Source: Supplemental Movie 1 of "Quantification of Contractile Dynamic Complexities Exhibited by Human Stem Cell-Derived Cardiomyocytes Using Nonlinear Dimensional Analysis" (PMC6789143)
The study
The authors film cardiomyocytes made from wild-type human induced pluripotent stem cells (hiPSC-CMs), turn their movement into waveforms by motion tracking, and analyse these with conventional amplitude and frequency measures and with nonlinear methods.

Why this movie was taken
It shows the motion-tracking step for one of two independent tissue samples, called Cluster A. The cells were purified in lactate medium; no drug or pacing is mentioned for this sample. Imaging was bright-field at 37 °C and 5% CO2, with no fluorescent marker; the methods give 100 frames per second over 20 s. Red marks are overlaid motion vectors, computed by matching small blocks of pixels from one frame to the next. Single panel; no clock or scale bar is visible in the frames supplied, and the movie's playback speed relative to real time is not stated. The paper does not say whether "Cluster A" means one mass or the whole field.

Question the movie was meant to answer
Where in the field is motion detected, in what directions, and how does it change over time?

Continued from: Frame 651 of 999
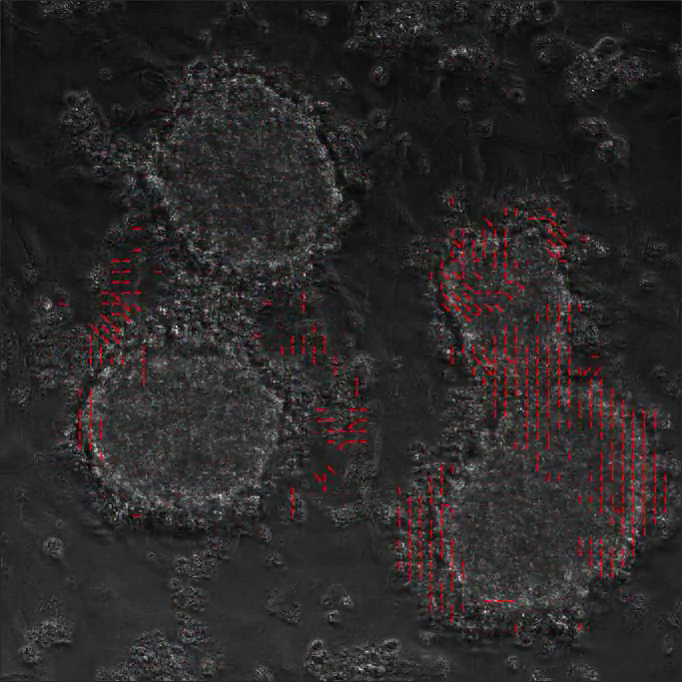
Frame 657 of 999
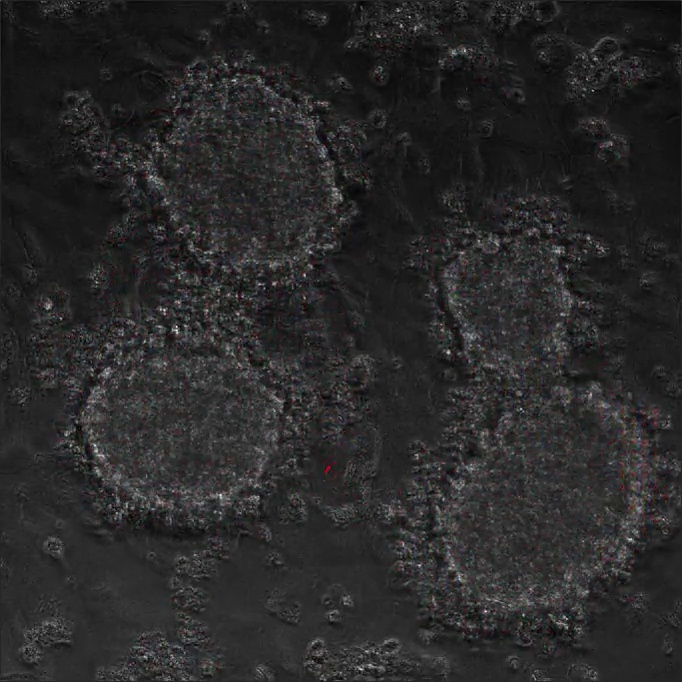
The tissue completes its fourth shortening and probably enters the brief hold at peak contraction, where myosin's pull is balanced by the stretched elastic load. Movement drains away region by region: the smaller right mass largely quiets by frame 652 as activity in its bridge shrinks, and by frame 655 the larger mass moves mainly along its outer flank, parallel to the pair's axis. The left pair keeps only a few marks in its flanking tissue and lower outer rim. By frame 656 nearly everything is still, apart from a familiar noise spot and faint marks on that outer flank, perhaps compression remnants.

The same flank crept last through frame 478, about 177 frames earlier, so its late finish is repeatable. The gap-facing flank stops sooner, which suggests uneven attachment or compliance around the mass, although later activation of the outer cells is possible. The sudden final stop may partly reflect slowing motion falling below one pixel per frame.

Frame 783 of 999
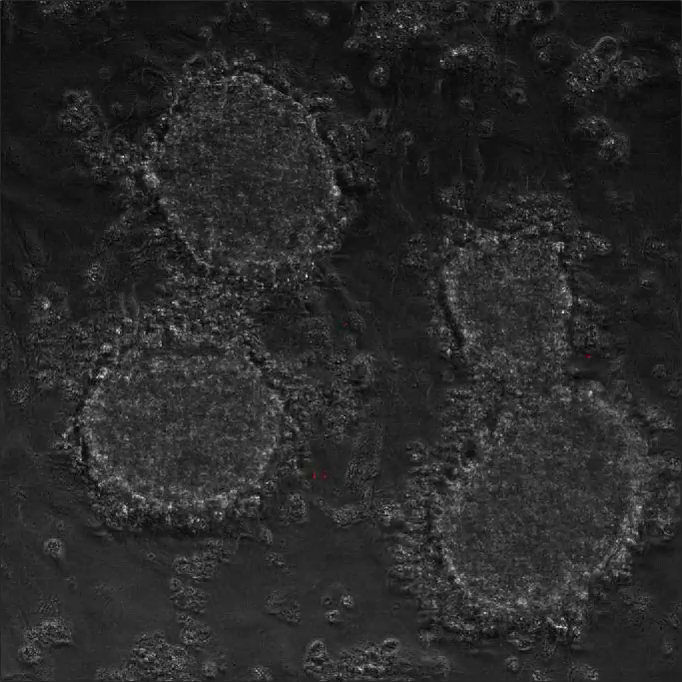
The tissue holds its fourth shortening until about frame 671, relaxes, then returns to rest with the next beat still pending. By frame 678 the right pair moves almost throughout, while the left pair moves around its rims and flanking tissue, its cores and bridge centre largely quiet. This matches frames 492–497, about one cycle earlier, and fits crossbridges detaching as calcium is cleared.

By frame 699 the masses have nearly stopped, but the left bridge, adjoining thin tissue and a sparse patch reaching across the gap toward the larger right mass still move. These thin cells probably settle passively as tension leaves the masses, though slower calcium removal is possible. On each beat so far the gap patch has been drawn toward the left pair and has then slid back, so although it includes a familiar noise spot, its coherent movement is real. A mechanical link out from the left pair is therefore supported; a link all the way to the right pair, or electrical coupling, remains unshown.

From frame 720 to 783 only isolated vectors appear. The established rhythm predicts a fifth onset around frames 809–815, so this silence reveals no missed beat.

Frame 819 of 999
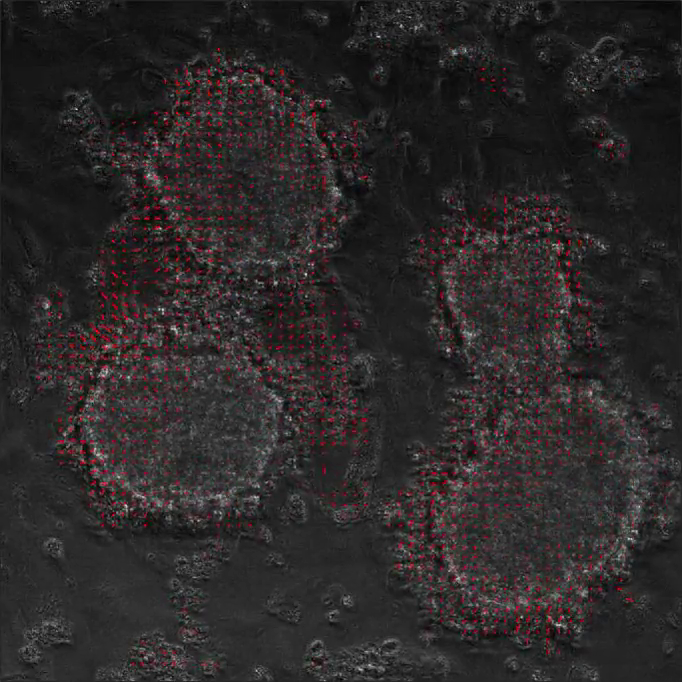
The tissue ends its rest and fires a fifth spontaneous beat. The masses stay still through frame 807. At frame 809 movement appears along the outer flank of the upper-left mass and in a small clump at the upper right, and by frame 811 all four masses are moving. The interval is about 180 frames, after 182, 184 and 182, so the intrinsic pacemaker varies by only a couple of percent.

On all five beats the upper-left mass has led by one or two frames, roughly 10–20 ms if playback is one-to-one, and the rest has followed almost together. Two independent pacemakers would tend to drift apart, so excitation spreading from near that mass, or mutual entrainment, is now more likely. In other cultures, thin fibroblasts linked cardiomyocyte networks electrically [PMC3123623], and cardiac spheroids synchronised through a mechanical link alone [PMC8313529]; either route could act here.

Early shortening spreads unevenly again: thin tissue flanking the left bridge moves more extensively by frame 819, while much of the lower-left core stays quiet. The left bridge itself is being drawn crosswise, and the right bridge is nearly still at its turning point. This supports stable load and opposing pulls, although delayed activation of the flanks remains possible.

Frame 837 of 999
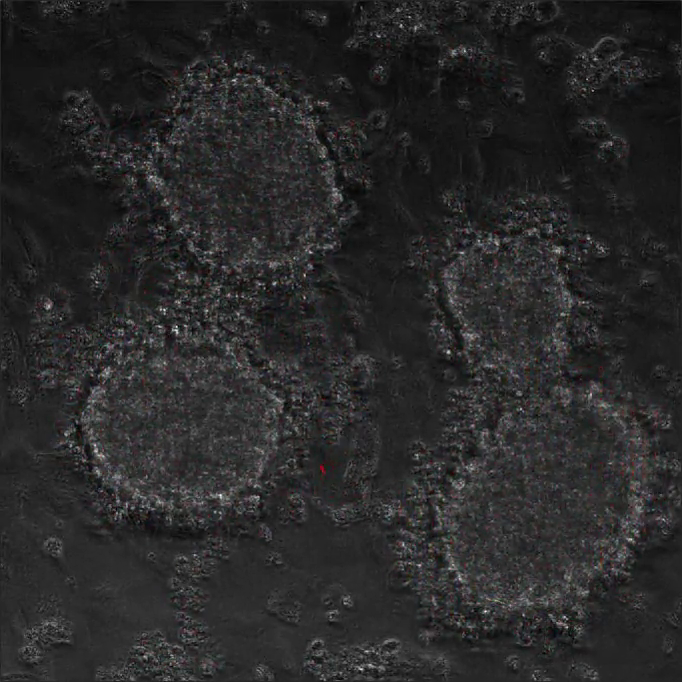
The tissue completes its fifth shortening and probably enters the brief hold at peak contraction. All four masses move at frame 822, but by frame 828 left-pair motion has shrunk to flanking tissue and the lower mass's outer rim. The smaller right mass then quiets, leaving the bridge and the larger mass's flanks moving along the pair's axis at frame 834; by frame 837 only a familiar noise spot is crisp. The faint marks at frame 825 probably reflect compression and arrow rescaling, not a pause.

Shortening lasts about 28–34 frames, roughly 0.3 s if playback is one-to-one, and ends about 180 frames after the fourth beat's did, so its duration seems as steady as the rhythm. At its peak the right pair is about 1% shorter than at rest, a small excursion for tissue that is probably anchored and stiff.

At frame 834 the bridge appears to move between two nearly still mass interiors. The smaller mass is in fact still following it slowly, below the tracker's threshold, while the larger mass's core is held. The tissue between the bridge and that core is therefore shortening late. This fits the larger mass drawing in its partner at the end of contraction, though later activation of bridge cells remains possible.

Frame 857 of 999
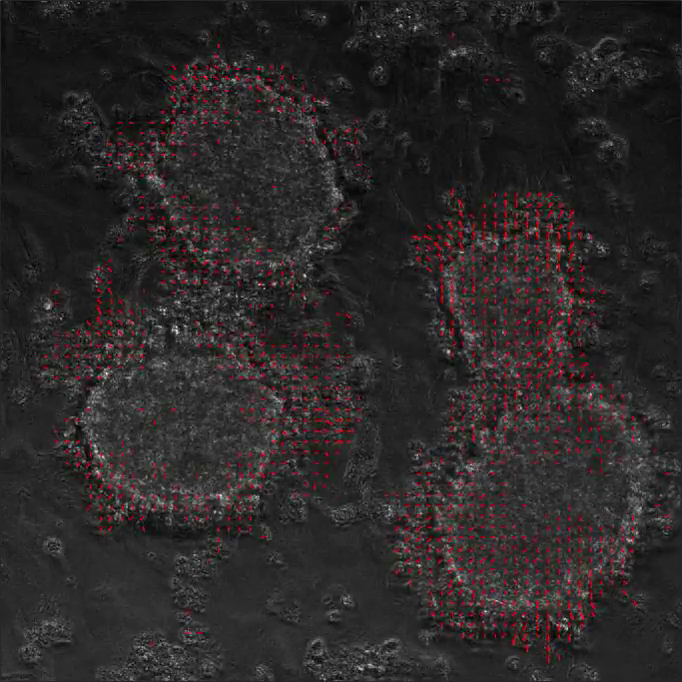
The tissue holds peak shortening for about 10–16 frames, with only isolated marks through frame 847, then relaxes from its fifth beat. Myosin's pull and elastic load probably balance during the hold, although motion below one pixel per frame would look the same.

Release first becomes detectable at frame 850 near opposite ends of the right pair: the far end of the larger mass and the outer part of the smaller one. This fits re-lengthening about an interior balance point, because the ends travel farthest and would cross the tracker's threshold first; earlier calcium clearance there is not required. By frame 854 the smaller mass and bridge move together along the pair's axis, so the smaller mass is probably carried largely as a block while length changes nearer the larger mass's still-quiet core.

The left pair has by then started only in flanking tissue and scattered rim sites, and moves widely around its margins by frame 857. This lag repeats earlier beats, matching frame 678 about 179 frames before, but load or calcium removal could cause it.

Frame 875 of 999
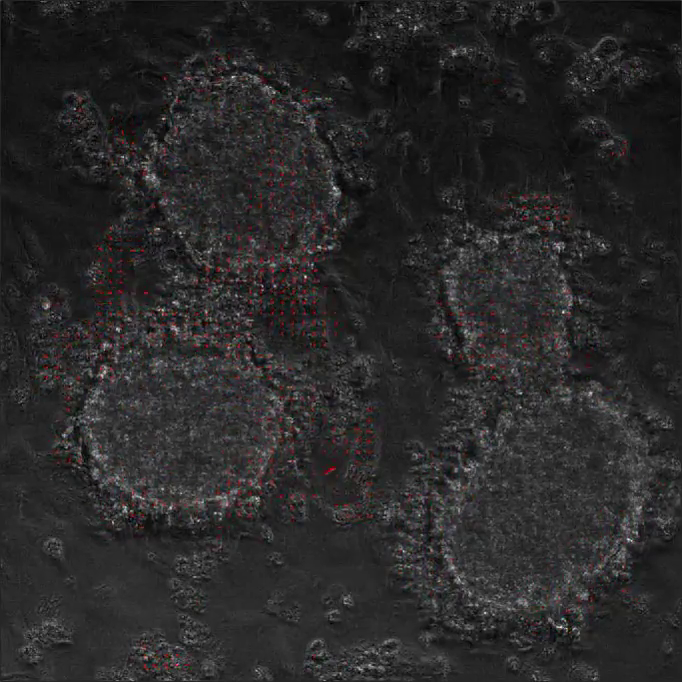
The tissue passes through its fastest relaxation and enters the slow settling stage. Movement is broadest at frame 860, when both left cores join in. The smaller right mass nearly stops by frame 866, while its larger partner, after thinning toward one flank, moves widely again at frame 869. By frame 872 the larger mass moves only along a far margin, and its partner resumes.

The upper-left mass moves mainly crosswise through frame 869; by frame 872 its gap-facing side and the adjoining bridge move obliquely or along the pair's axis while its outer half is still. This turn appeared at frames 504–511, two cycles earlier, so it is reproducible. One half moving against the other means the mass deforms rather than shifting as a block, probably through uneven elastic recoil, although locally delayed calcium removal remains possible.

The bottom clump also moves late, supporting its link to the beat. At frame 875 only a noise spot is crisp, yet the masses are not fully back at their rest positions and are still creeping toward them, so relaxation is unfinished rather than paused.

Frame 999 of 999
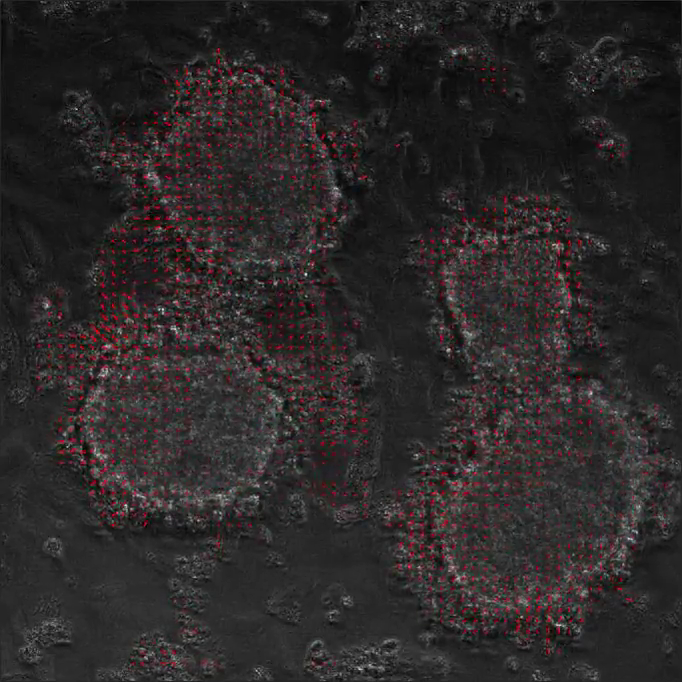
The tissue finishes settling, rests, and fires a sixth spontaneous beat as the movie ends. Movement has stopped by frame 896 and the masses stay still through frame 987. At frame 989 the outer flank of the upper-left mass moves first, with marks at a clump at the upper right; by frame 991 all four masses are moving. The five onset intervals are about 182, 184, 182, 180 and 180 frames, a mean near 182 with about 1% spread and no clear drift. That is about 33 beats per minute if playback is one-to-one, but a full 20 s recording would hold about 2,000 frames, so this is either an excerpt or a thinned recording.

The pattern resembles frame 637, two cycles earlier: strong inward motion in the left pair's outer flank, largely crosswise motion along the larger right mass's gap-facing side, and a right bridge near its turning point. The left bridge is again being drawn crosswise, and the lower-left core stays nearly still, probably because tension balances there, though activation delays remain possible.

The upper-left mass has now led all six beats. That favours a trigger in or near it, but motion cannot show whether it carries the pacemaker or merely starts to move soonest.

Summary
These hiPSC-derived cardiomyocytes form four dense masses in two bridged pairs that beat spontaneously. In such cells generally, depolarisation admits calcium, myosin shortens the tissue, and calcium removal lets it relax; this movie shows only the movement. Six beats begin at about frames 81, 263, 447, 629, 809 and 989, a mean period near 182 frames with about 1% spread (1.8 s if playback is one-to-one).

Each beat repeats a sequence. Movement appears first at the upper-left mass, usually along its outer flank (frames 81, 629), and covers all four masses within two to four frames. The rims are drawn inward, fast at first, then slowing and narrowing to the right pair's bridge and flanks (frames 105, 287, 651, 834); the right pair ends about 1% shorter. A hold of roughly 8–14 frames follows (frames 109–119, 837–847). Slower outward relaxation starts in the right pair's smaller mass, bridge and far end, spreads through the left (frames 497, 857) and ends around the left bridge (frames 331, 699). The masses then return to their starting positions and rest for roughly half the cycle.

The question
The movie answers most of it. Where is clear: motion involves all four masses, both bridges, the flanking tissue, thin tissue in the gap and a few separate clumps (frames 497, 999), while most other clumps stay still. Isolated vectors at rest (frames 1, 783) are probably noise. Change over time is also clear: one contraction, hold and relaxation per beat, with a repeatable regional order.

Directions are partly readable from the vectors, which show axes but not polarity; the shift of the tissue itself supplies the sense. Shortening draws rims inward and the right pair's ends together, and relaxation reverses this. The return path is curved, turning from crosswise to axial in the upper-left mass and from axial to sideways in the smaller right one (frames 504–511, 869–872). Whole-step matching, arrow rescaling and compression make vector lengths and apparent pauses unreliable.

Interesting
First, the upper-left mass leads on all six beats by one or two frames, and the separated pairs never drift apart. A shared trigger near it is likely (fairly confident), but in other hiPSC-cardiomyocyte sheets contraction did not always start where excitation did [PMC7511828], and cardiac spheroids can synchronise through a mechanical link alone [PMC8313529]. Voltage imaging before and after cutting the gap tissue, with contraction blocked by blebbistatin in parallel samples, could separate electrical from mechanical coupling.

Second, the right pair's balance point moves during shortening. Its bridge and larger mass first shift toward the smaller mass, then the bridge reverses toward the larger one (frames 637–651). The movement is reproducible (confident); staggered activation or uneven load could cause it. The smaller mass and bridge then release first although the pair finishes shortening last. Simultaneous calcium imaging and motion tracking, plus local stiffness measurements, would test these causes.

Third, the lower-left core stays nearly still while its rims converge, and the left bridge centre is drawn crosswise but hardly moves along the pair's axis. Opposing pulls could balance there, concentrating strain in the bridge (moderately confident), although quiet regions could be weakly contractile. Strain mapping with calcium imaging, then laser cutting one bridge, would distinguish these possibilities.

